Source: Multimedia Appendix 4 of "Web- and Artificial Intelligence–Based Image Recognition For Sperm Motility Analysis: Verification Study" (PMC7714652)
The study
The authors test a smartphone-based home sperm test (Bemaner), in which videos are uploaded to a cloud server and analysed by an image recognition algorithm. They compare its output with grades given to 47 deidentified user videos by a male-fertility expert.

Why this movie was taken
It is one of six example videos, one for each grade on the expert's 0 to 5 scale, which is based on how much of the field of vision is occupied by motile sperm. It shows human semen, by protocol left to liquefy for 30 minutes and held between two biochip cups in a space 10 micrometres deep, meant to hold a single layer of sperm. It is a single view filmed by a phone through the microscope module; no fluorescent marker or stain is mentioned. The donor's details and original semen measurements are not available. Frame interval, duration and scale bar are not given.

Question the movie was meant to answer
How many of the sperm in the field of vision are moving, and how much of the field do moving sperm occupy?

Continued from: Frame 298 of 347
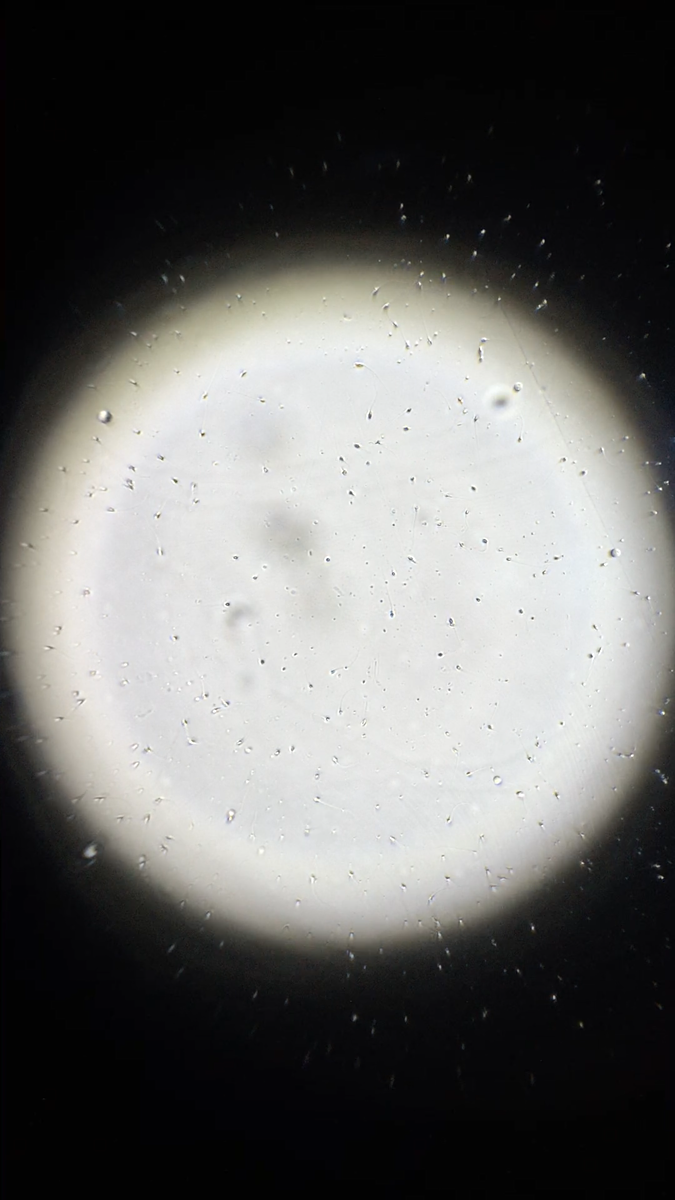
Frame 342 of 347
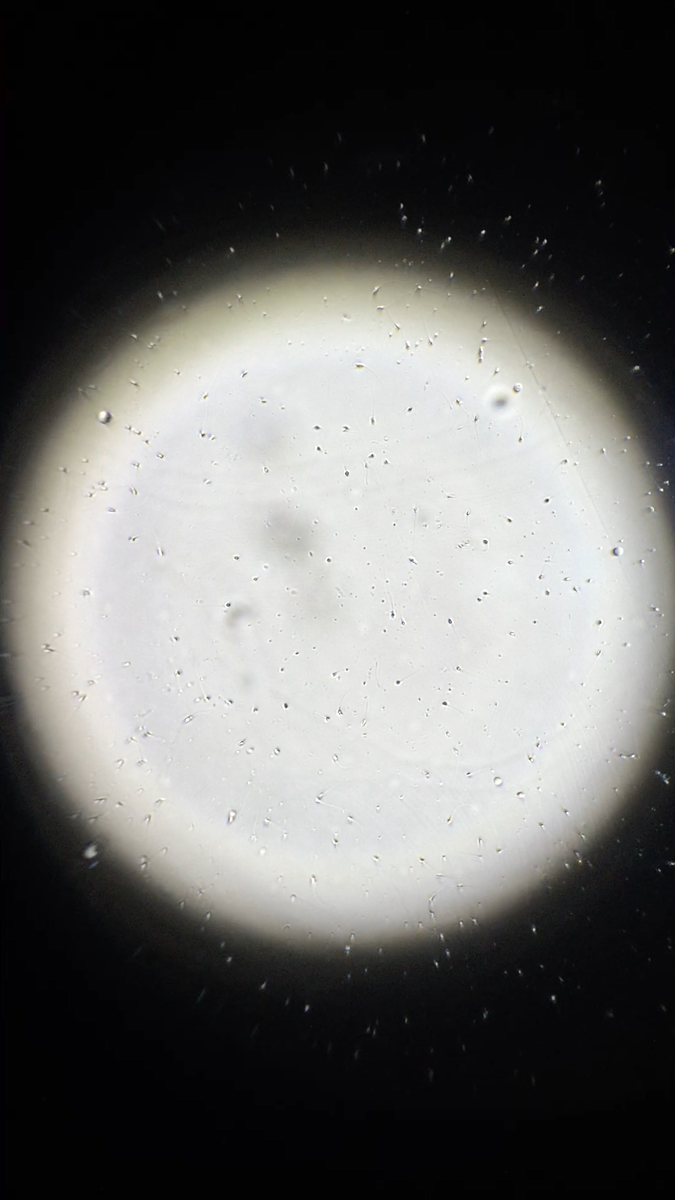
The swimmers hold both course and speed, as expected when each flagellum beats regularly and its ATP supply keeps pace with dynein. Right of the centre, one sperm moves steadily down and to the right while another, further out, moves down and to the left, so their paths converge. Each gains roughly six head lengths in near-equal steps without a visible stall, close to the pace of the sperm timed earlier. A fixed head below them, the vertical row and the upper-right round bodies stay put, so a current cannot explain the paths.

The round body near the right margin shifts only slightly, mostly early on, then stops, giving no sign of continuing drift. The long-tailed cell at upper centre also shifts by about half a head length, so it may be loosely tethered or nudged by a neighbour, and not firmly stuck. The probable quiescent sperm near the centre remains in place after almost the whole movie, consistent with lasting immotility. The motile share shows no clear change.

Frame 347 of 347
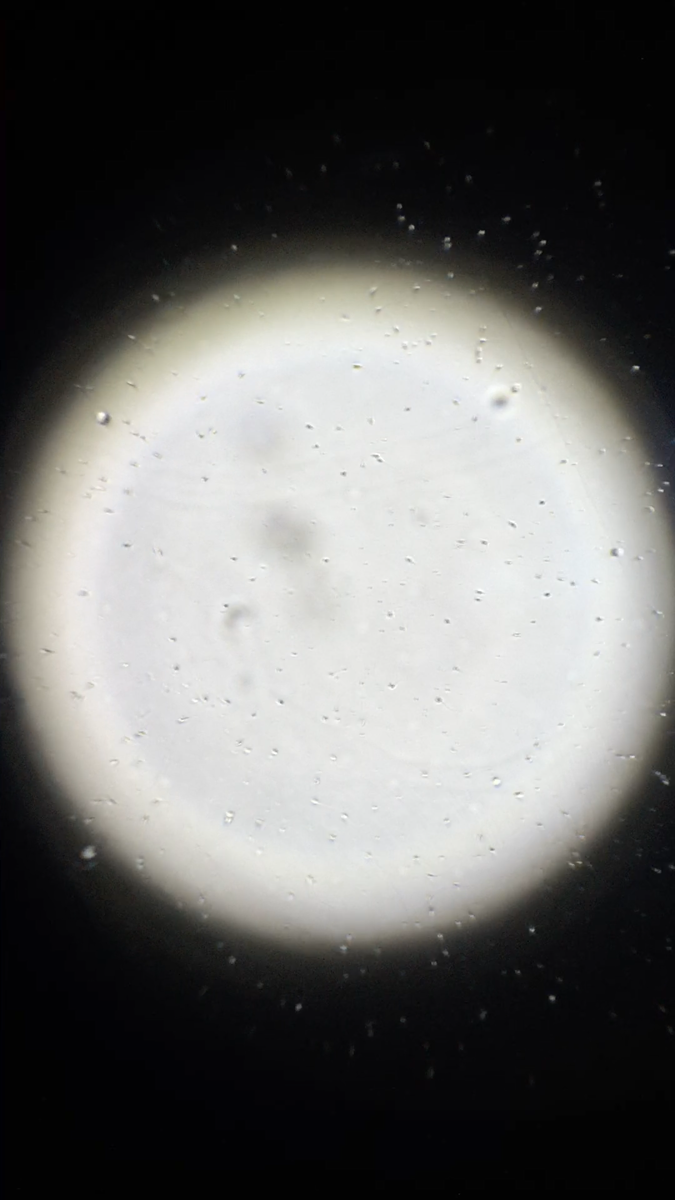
The motile sperm are probably still swimming as the movie ends. Right of the centre, the two on converging courses appear to keep them, one edging down and slightly right, the other down and left, each by a fraction of a head length. Their opposite sideways motion fits two separately beating flagella. In the last two frames tails and many small heads fade abruptly across the whole field, while the fixed round bodies soften too, so this is image blur and not a halt in beating or a loss of cells.

The probable quiescent sperm near the centre still holds its head in place, though its tail can no longer be judged. Over the movie, a substantial set of sperm progressed independently throughout the field, while many others stayed fixed. These frames show lasting differences in motility but cannot give an exact motile fraction, nor separate dead sperm from live, stuck ones.

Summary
Sperm swim when dynein, fuelled by ATP, slides the microtubules of the axoneme and sends bends down the flagellum. Liquefied semen lets each cell progress on its own. This sample held a mixed population that split cleanly: most bodies either stayed put or swam, with few at intermediate speeds. Typical swimmers advanced about an eighth of a head length per frame, near 17 micrometres per second if the phone recorded 30 frames per second (a guess). Their courses were independent. Two swimmers met soon after frame 45, travelled side by side until about frame 100 and parted (frames 45 to 118); others slid round large round bodies (89 to 118 and 254 to 298) or along a quiescent cell (134 to 178). None stayed attached. A probably quiescent sperm near the centre kept its place and straight tail until the final blur, and another below it kept a hooked tail through frames 150 to 250.

Nearly all still cells shared a slow creep toward the lower right, usually one to one and a half head lengths over the movie. It is far too slow and uniform to explain the swimmers. One blurred round body at the upper right did not move at all, so it is probably fixed to the chamber or optics. The motile share showed no clear change.

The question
Some 45 to 65 sperm were progressing in the lit disc at a time, among about 165 to 180 bodies that could be followed, so roughly 27 to 38 percent, depending on how slow a cell still counts. The share is approximate: some small still bodies may not be sperm, cells in the dark margin were not counted, and sperm turning in place were largely missed. Progressing sperm occur in every part of the disc, with open fluid between them, and their heads cover well under 1 percent of its area at any moment. The same measurement found none in the grade 0 example, about 5 in grade 1 and about 250 in grade 3. By elimination among the examples compared by label, this is the grade 2 film, and its count fits between its neighbours. The moving share alone would not rank it so clearly.

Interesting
First, some non-progressing sperm are plainly alive. One between the centre and the lower margin circled within two to three head lengths, a turn every 17 frames or so, early in the movie, and a similarly vigorous cell was there near frame 300. A grade based only on progress would miss it. Confidence is high that such cells exist, low for how many. High-speed phase contrast and an eosin vitality stain would separate turning, tethered and dead cells.

Second, one swimmer's head switched between solid and bright-centred about every four frames (118 to 134), and rhythmic flicker was common in tracked swimmers but absent from still heads. This suggests rolling driven by an out-of-plane beat. Confidence is moderate, since rocking could mimic it and a phone's frame rate can alias the rhythm. High-speed imaging at several depths would test it.

Third, about nine in ten swimmers followed for 60 frames or longer kept fairly straight average courses, but a few curved steadily, one above the centre through almost a full loop between frames 178 and 342. In mouse sperm, rolling turns an asymmetric beat into a straight path, while non-rolling cells circle [PMC4354980]. Comparing head flicker in straight and curving cells would test whether that holds here; confidence is low.

